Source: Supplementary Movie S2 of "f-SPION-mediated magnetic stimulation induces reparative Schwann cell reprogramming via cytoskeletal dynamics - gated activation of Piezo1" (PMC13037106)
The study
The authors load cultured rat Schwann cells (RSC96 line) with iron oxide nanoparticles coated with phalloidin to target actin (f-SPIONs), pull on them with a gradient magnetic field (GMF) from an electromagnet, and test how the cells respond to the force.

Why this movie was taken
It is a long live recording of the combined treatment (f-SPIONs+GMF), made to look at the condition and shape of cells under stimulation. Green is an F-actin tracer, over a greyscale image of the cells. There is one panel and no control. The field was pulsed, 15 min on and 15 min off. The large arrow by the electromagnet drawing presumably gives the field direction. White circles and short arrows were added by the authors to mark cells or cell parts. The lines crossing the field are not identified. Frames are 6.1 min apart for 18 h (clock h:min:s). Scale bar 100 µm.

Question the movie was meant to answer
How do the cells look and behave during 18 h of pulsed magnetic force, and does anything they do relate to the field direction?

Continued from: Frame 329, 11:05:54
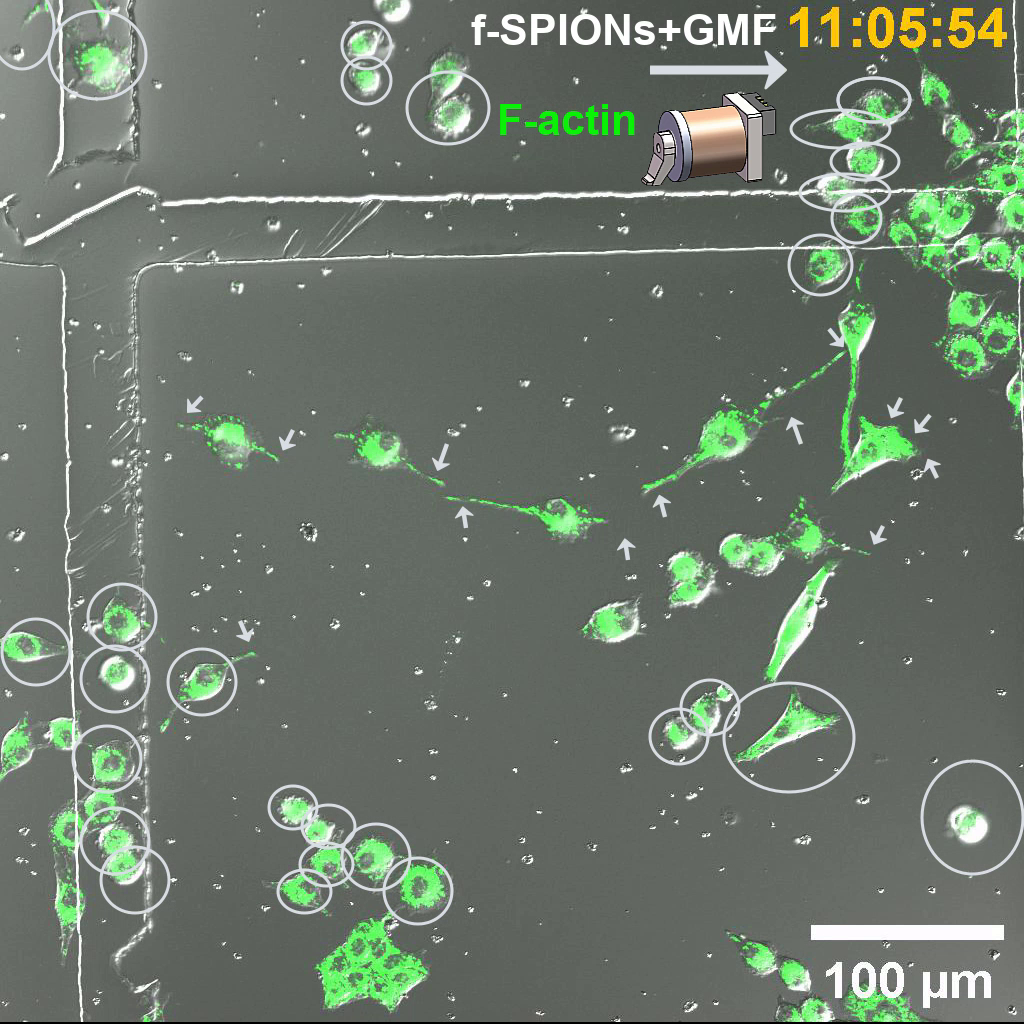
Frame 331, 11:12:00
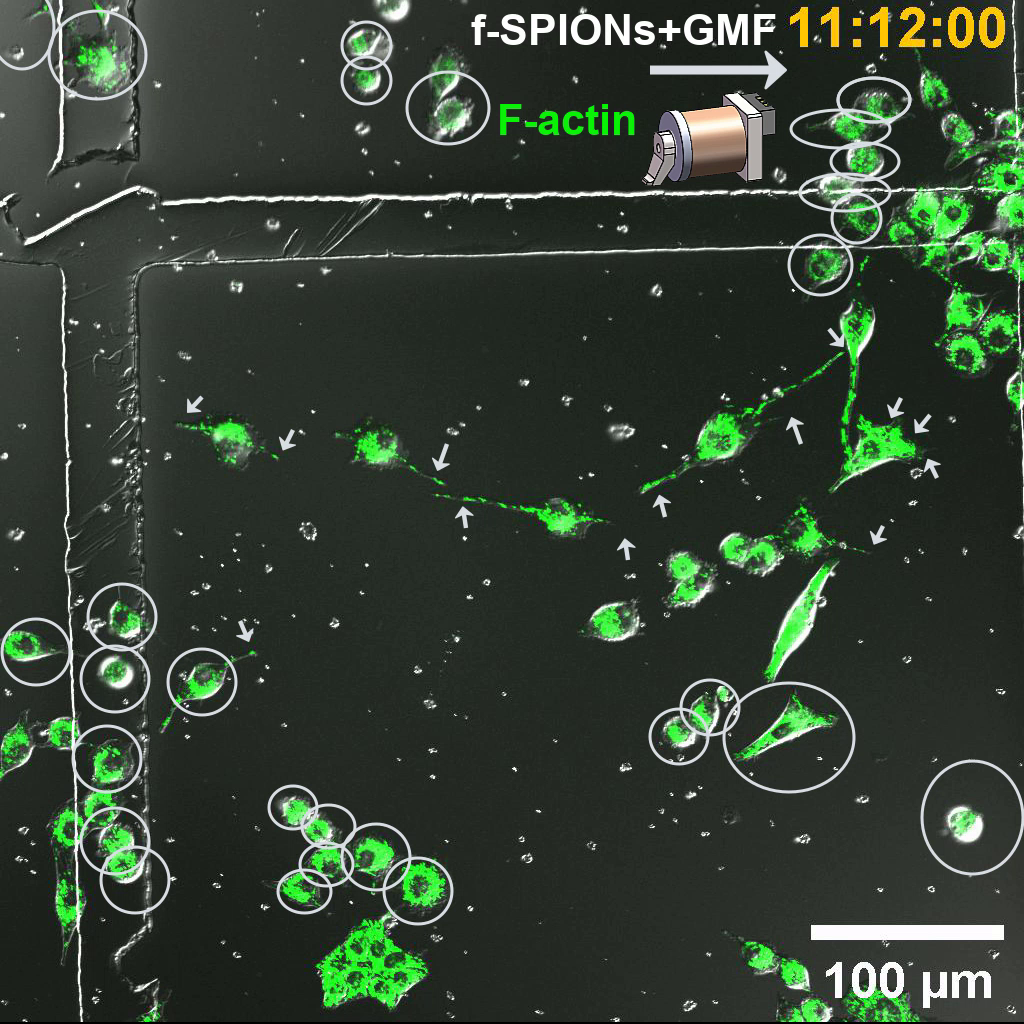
The cells mostly hold their shape over these six minutes, as expected when adhesions and established processes persist while only the tips remodel. The clearest change is in the lower central cell, whose process gains roughly 6 µm against the field arrow while its body stays put. Its tip now lies alongside the end of its neighbour's process without visible recoil from either cell. About 1 µm/min is plausible for actin-driven tip growth, and this continues the regrowth that followed the earlier withdrawal. Nearby cell contact could be guiding it, but one short advance can't separate that from chance.

The upper-ridge cell keeps its long process on the lobed cell. The oblique arrow-marked cell below the ridge, which has been advancing against the arrow, keeps its long trailing process on the upper-ridge cell, so these contacts are at least briefly stable. The isolated cell remains round, as does a refractile circled cell in the left strip, without visible cleavage in either. The abrupt darkening of the greyscale image makes the F-actin tracer stand out, so it isn't evidence of new polymerisation.

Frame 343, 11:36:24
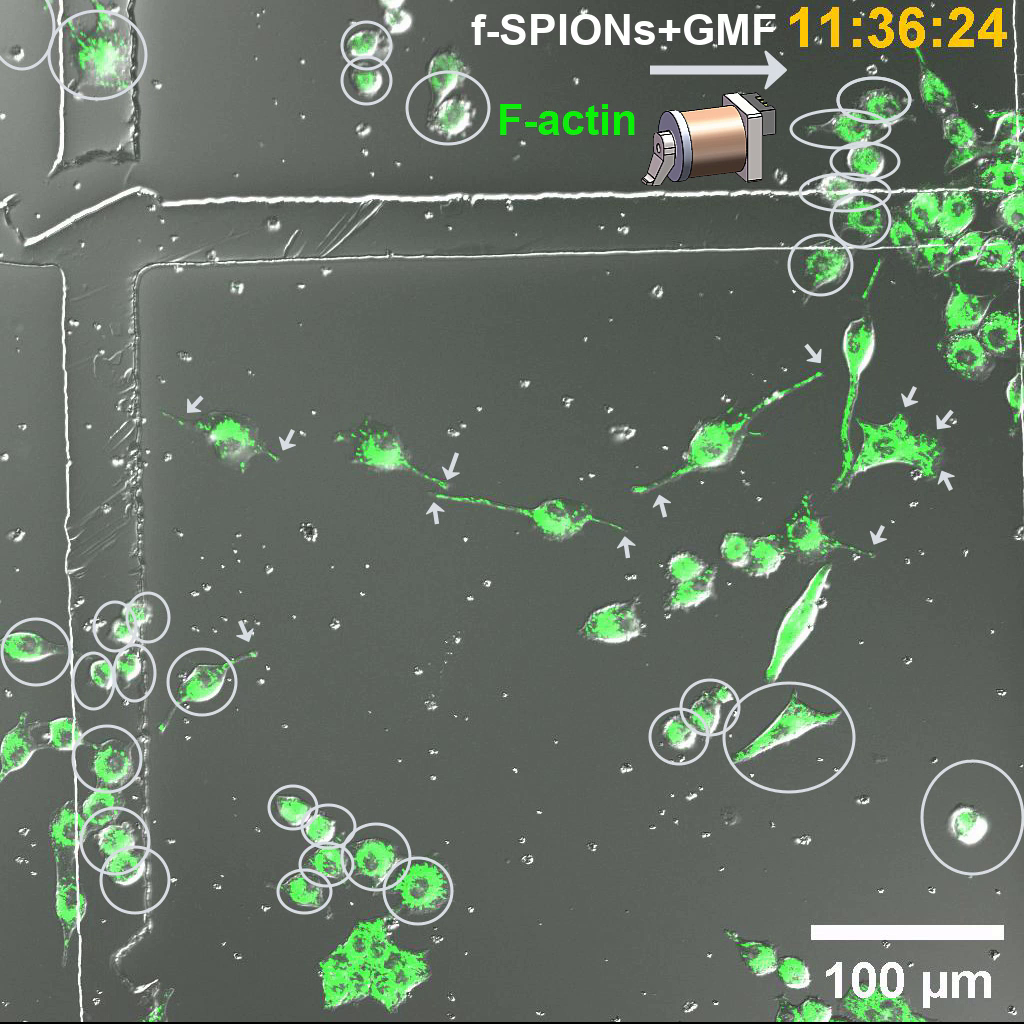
Two neighbouring circled cells in the left strip are dividing. The refractile one noted at 11:12 has split by 11:18, so its rounding was mitotic, and the cell above it is a closely apposed pair by 11:36. Both pairs lie roughly along the field arrow, across the strip, but earlier division axes were mixed and two divisions in one place can't separate field from local geometry.

The oblique cell's trailing process breaks its contact with the upper-ridge cell between 11:18 and 11:24. It recoils about 15 µm toward the body, partly against the arrow, then holds still, probably because adhesion fails and the shaft relaxes to remaining grips. The body has meanwhile crept several micrometres against the arrow, so the tail was probably under rising tension. The upper-ridge cell slides its body about 10 µm along its process, across the arrow, keeping contact with the lobed cell, whose free edge spreads several micrometres with the arrow.

The left central cell extends about 8 µm against the arrow and the lower central cell a similar distance with it, so protrusion still follows each cell's own axis. The isolated cell remains round and undivided.

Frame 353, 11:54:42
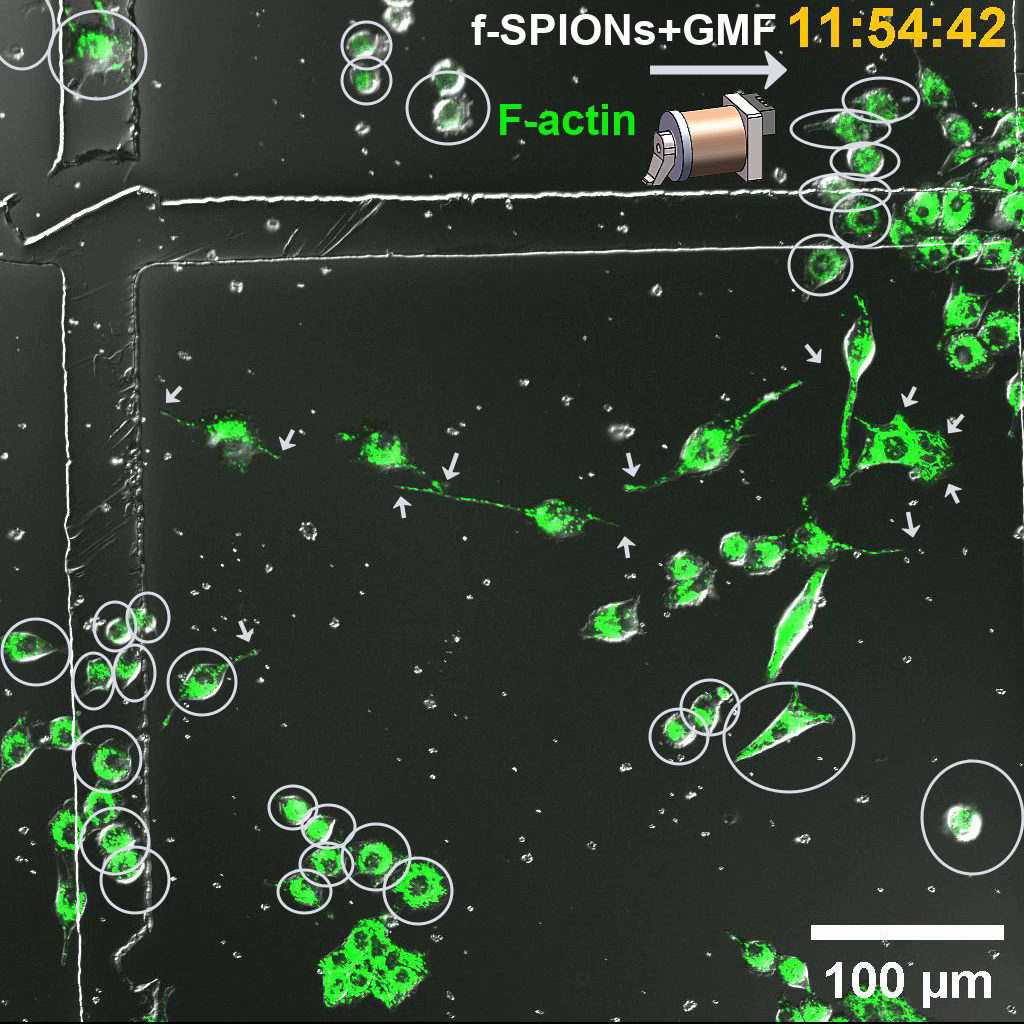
The bipolar cells are remodelling their two ends separately. The lower central cell extends its inner process about 17 µm against the field arrow, mostly after 11:48, so it now runs alongside its neighbour's process. Its body stays put and neither cell recoils, so contact probably guides the tip rather than repelling it. The cell above the round pair does the reverse, steadily extending about 15 µm with the arrow. Opposite growth at similar rates argues against a simple pull on the leading actin.

The upper-ridge cell withdraws about 20 µm of rear process by 11:48, while its body and its contact with the lobed cell hold. Rear adhesions have probably failed, but that shortening hasn't pulled the body forward. The oblique cell loses a further 10 µm from its trailing process, abruptly after 11:48, while its front gains about 5 µm. It thus keeps the polarity it has had for hours, advancing against the arrow as its rear lets go in steps.

The newly divided left-strip cells look flatter and less refractile, consistent with early respreading. At the upper edge, an uncircled cell beside a circled one has just rounded, perhaps entering mitosis. The isolated cell remains round.

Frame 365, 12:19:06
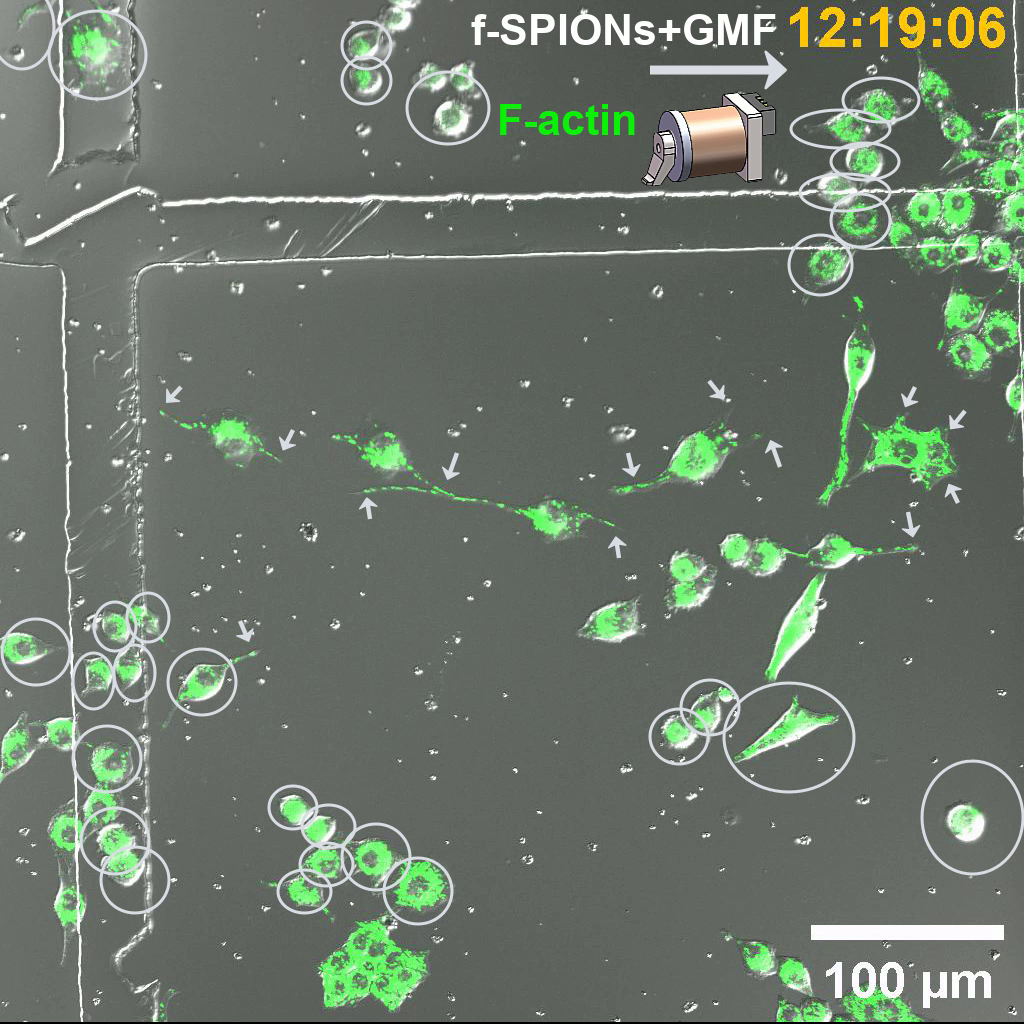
The oblique cell is releasing its rear while it continues against the field arrow, the direction it has held since early in the recording. Its front creeps about 7 µm that way from 12:00 onward, while the trailing process holds until 12:13, then collapses by roughly 40 µm within six minutes, leaving short stubs. The front's gain before the rear's failure suggests that advance stretches a tail anchored by residual adhesions, until they release and actomyosin pulls it in.

The cell above the round pair goes the opposite way. It withdraws its side process and slides its body about 12 µm with the arrow into the existing process, becoming bipolar. The upper-ridge cell extends its tip about 10 µm across the arrow, past the lobed cell, and the lower central cell gains almost 20 µm against it, still without recoil along its neighbour. Neighbouring cells thus take different directions at once.

At the upper edge, the rounded uncircled cell has divided by 12:13, its daughters side by side along the arrow, and the circled cell beneath it is growing rounder and more refractile. The isolated cell remains round.

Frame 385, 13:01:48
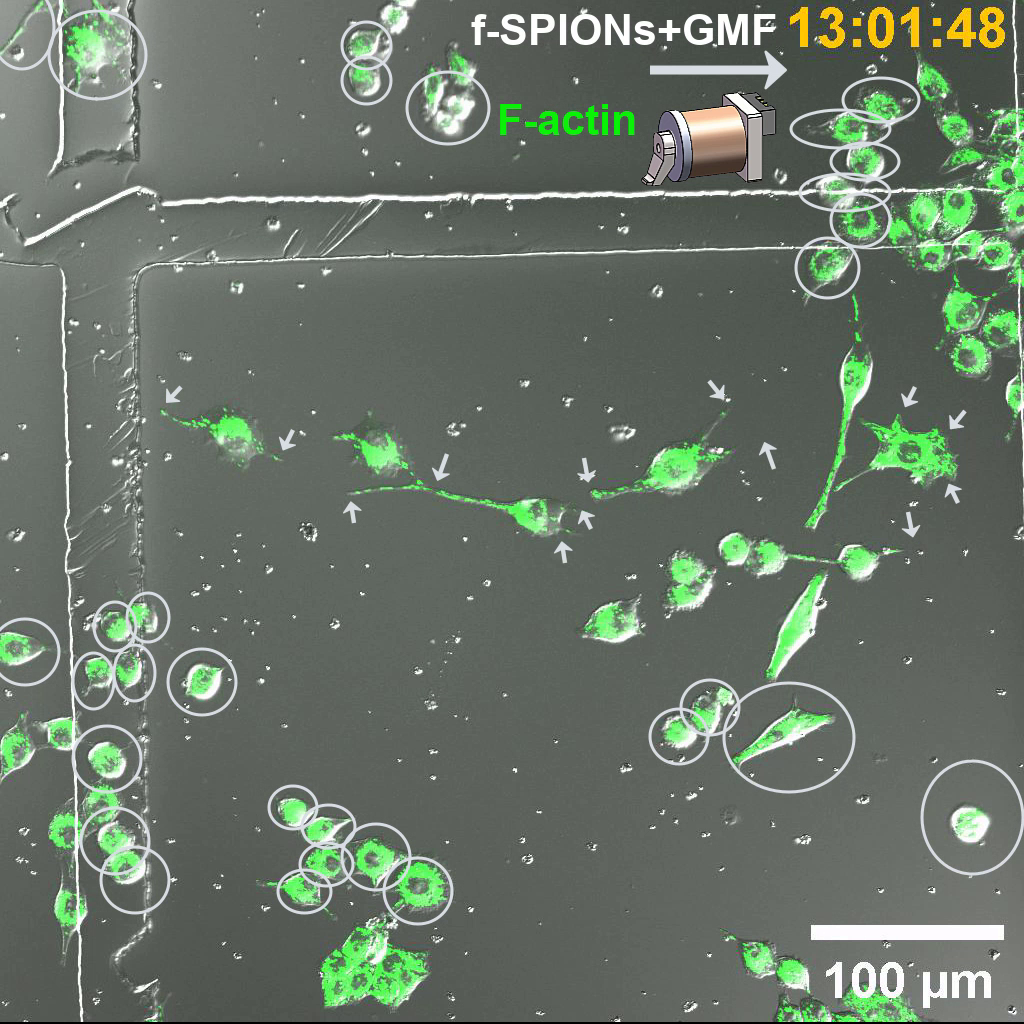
Neighbouring cells are now carrying their bodies in opposite directions, each into a process it built earlier. The oblique cell moves its body and front about 10 µm against the field arrow. Its rear, reduced to stubs at 12:19, shows two thin actin-positive fibres of about 25–30 µm by 12:37, and one fades again after 12:55. The lower central cell shifts similarly while steadily losing about 20 µm of rear process, so the oblique cell follows close behind it. The cell above the round pair moves about 10 µm with the arrow, and the upper-ridge cell slides across it. Myosin contraction with rear release probably drives these shifts.

The arrow-marked circled cell beside the left strip is rounding, which could be mitotic entry or contraction. The circled cell at the upper edge becomes a smooth sphere by 12:43 and two-lobed by 13:01, as expected in cytokinesis. The isolated cell stays round.

In the compact cluster below the lower circled group, one spread cell turns granular and refractile from about 12:25 and draws inward without first becoming a smooth sphere. That differs from the mitoses seen so far and may be stress or early death, though no marker reports it.

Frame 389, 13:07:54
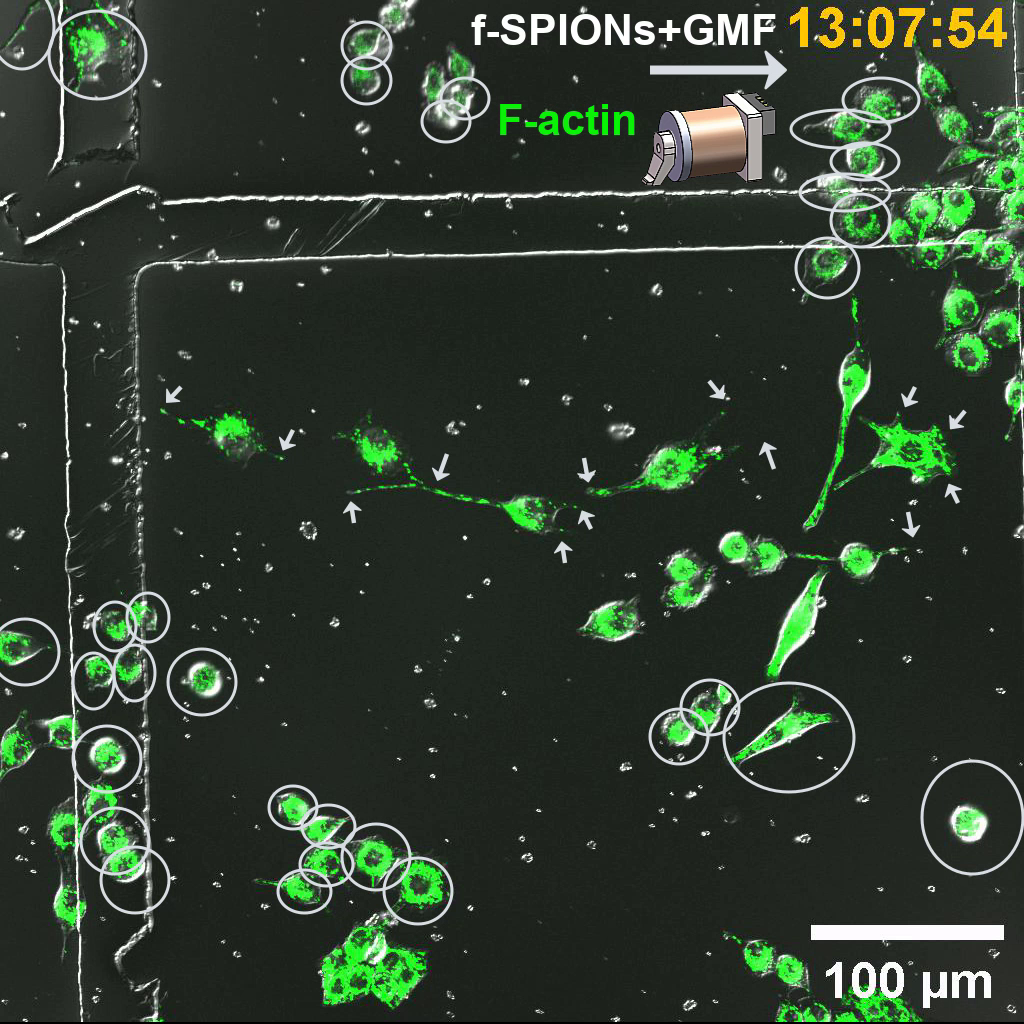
The circled cell at the upper edge completes its division, resolving into two small, closely apposed bodies that the authors circle separately. Both outlines remain irregular. Cortical blebbing is common during cytokinesis in other cells, but respreading of both daughters would be needed to confirm that they are healthy. The arrow-marked cell beside the left strip has lost its last pointed corner and become a smooth, refractile sphere, as expected if adhesions are released and cortical tension rises at mitotic entry, but no cleavage is visible yet. The refractile cell in the compact cluster has not split, and it continues to pull in among its spread neighbours.

The migrating cells barely change. The lower central cell carries its body about 3 to 4 µm further against the field arrow, with its front still along its neighbour, while the lobed and upper-ridge cells keep their contact. The isolated cell has stayed round for nearly four hours, further weakening normal mitosis as an explanation.

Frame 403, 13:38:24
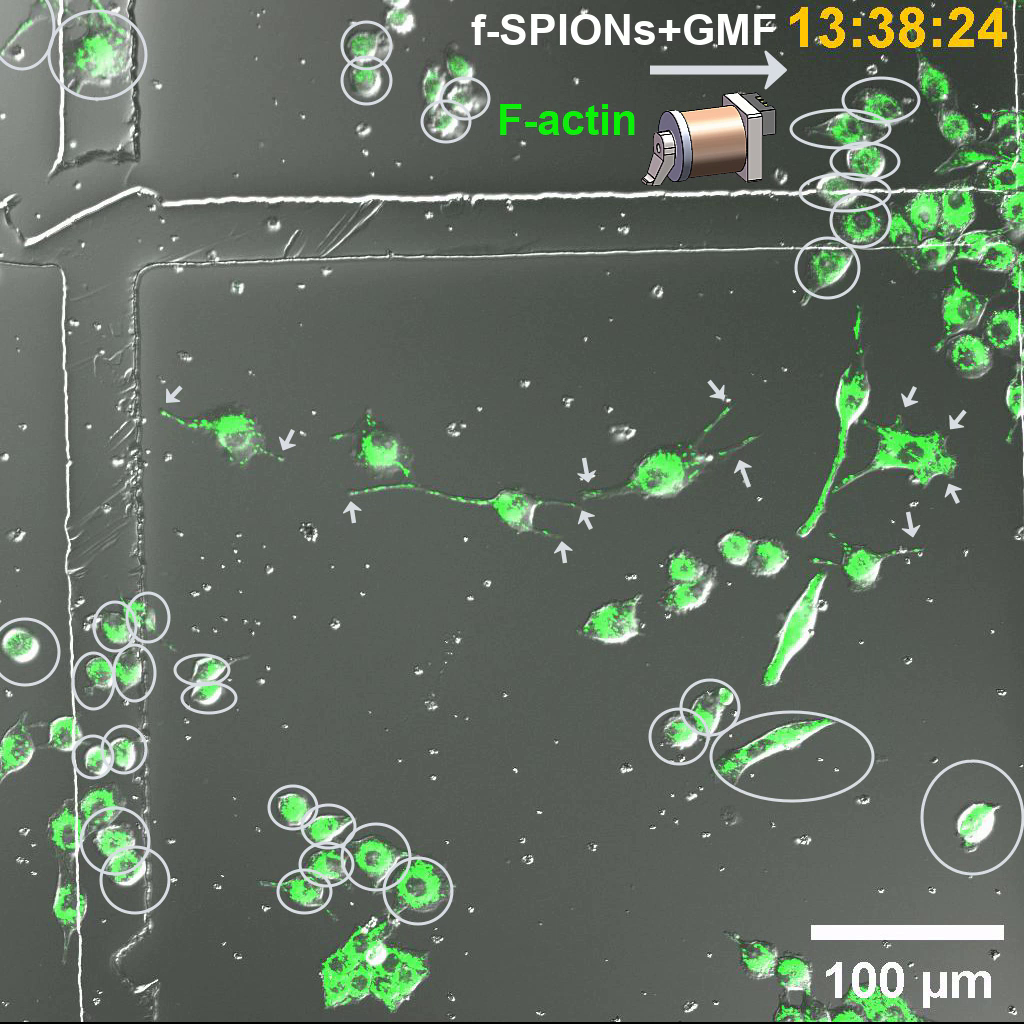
Two more of the rounded cells prove to be mitotic. The arrow-marked cell beside the left strip has cleaved by 13:14, with its daughters stacked across the field arrow. A nearby strip cell is two by 13:32, roughly along the arrow, so neighbouring spindles still share no direction. The left-edge cell has withdrawn its point and rounded, perhaps to divide next. The isolated cell ends its long rounding, becoming elongated and pointed by 13:38, which looks more like respreading than late cytokinesis and makes permanent arrest less likely. By contrast, the refractile cell in the compact cluster is now a bright sphere by 13:26 and shows no cleavage, an hour after it began to change.

The lower central cell slides its body about 10 µm against the arrow while its front stays put, and its neighbour's overlapping process shortens. The oblique cell's body shifts nearly as far the same way, tethered by both rear fibres; the one that faded after 12:55 is visible again, so it had regrown or merely dimmed. The upper-ridge cell moves about 10 µm across the arrow. The background lightens, so the paler tracer isn't evidence of actin loss.

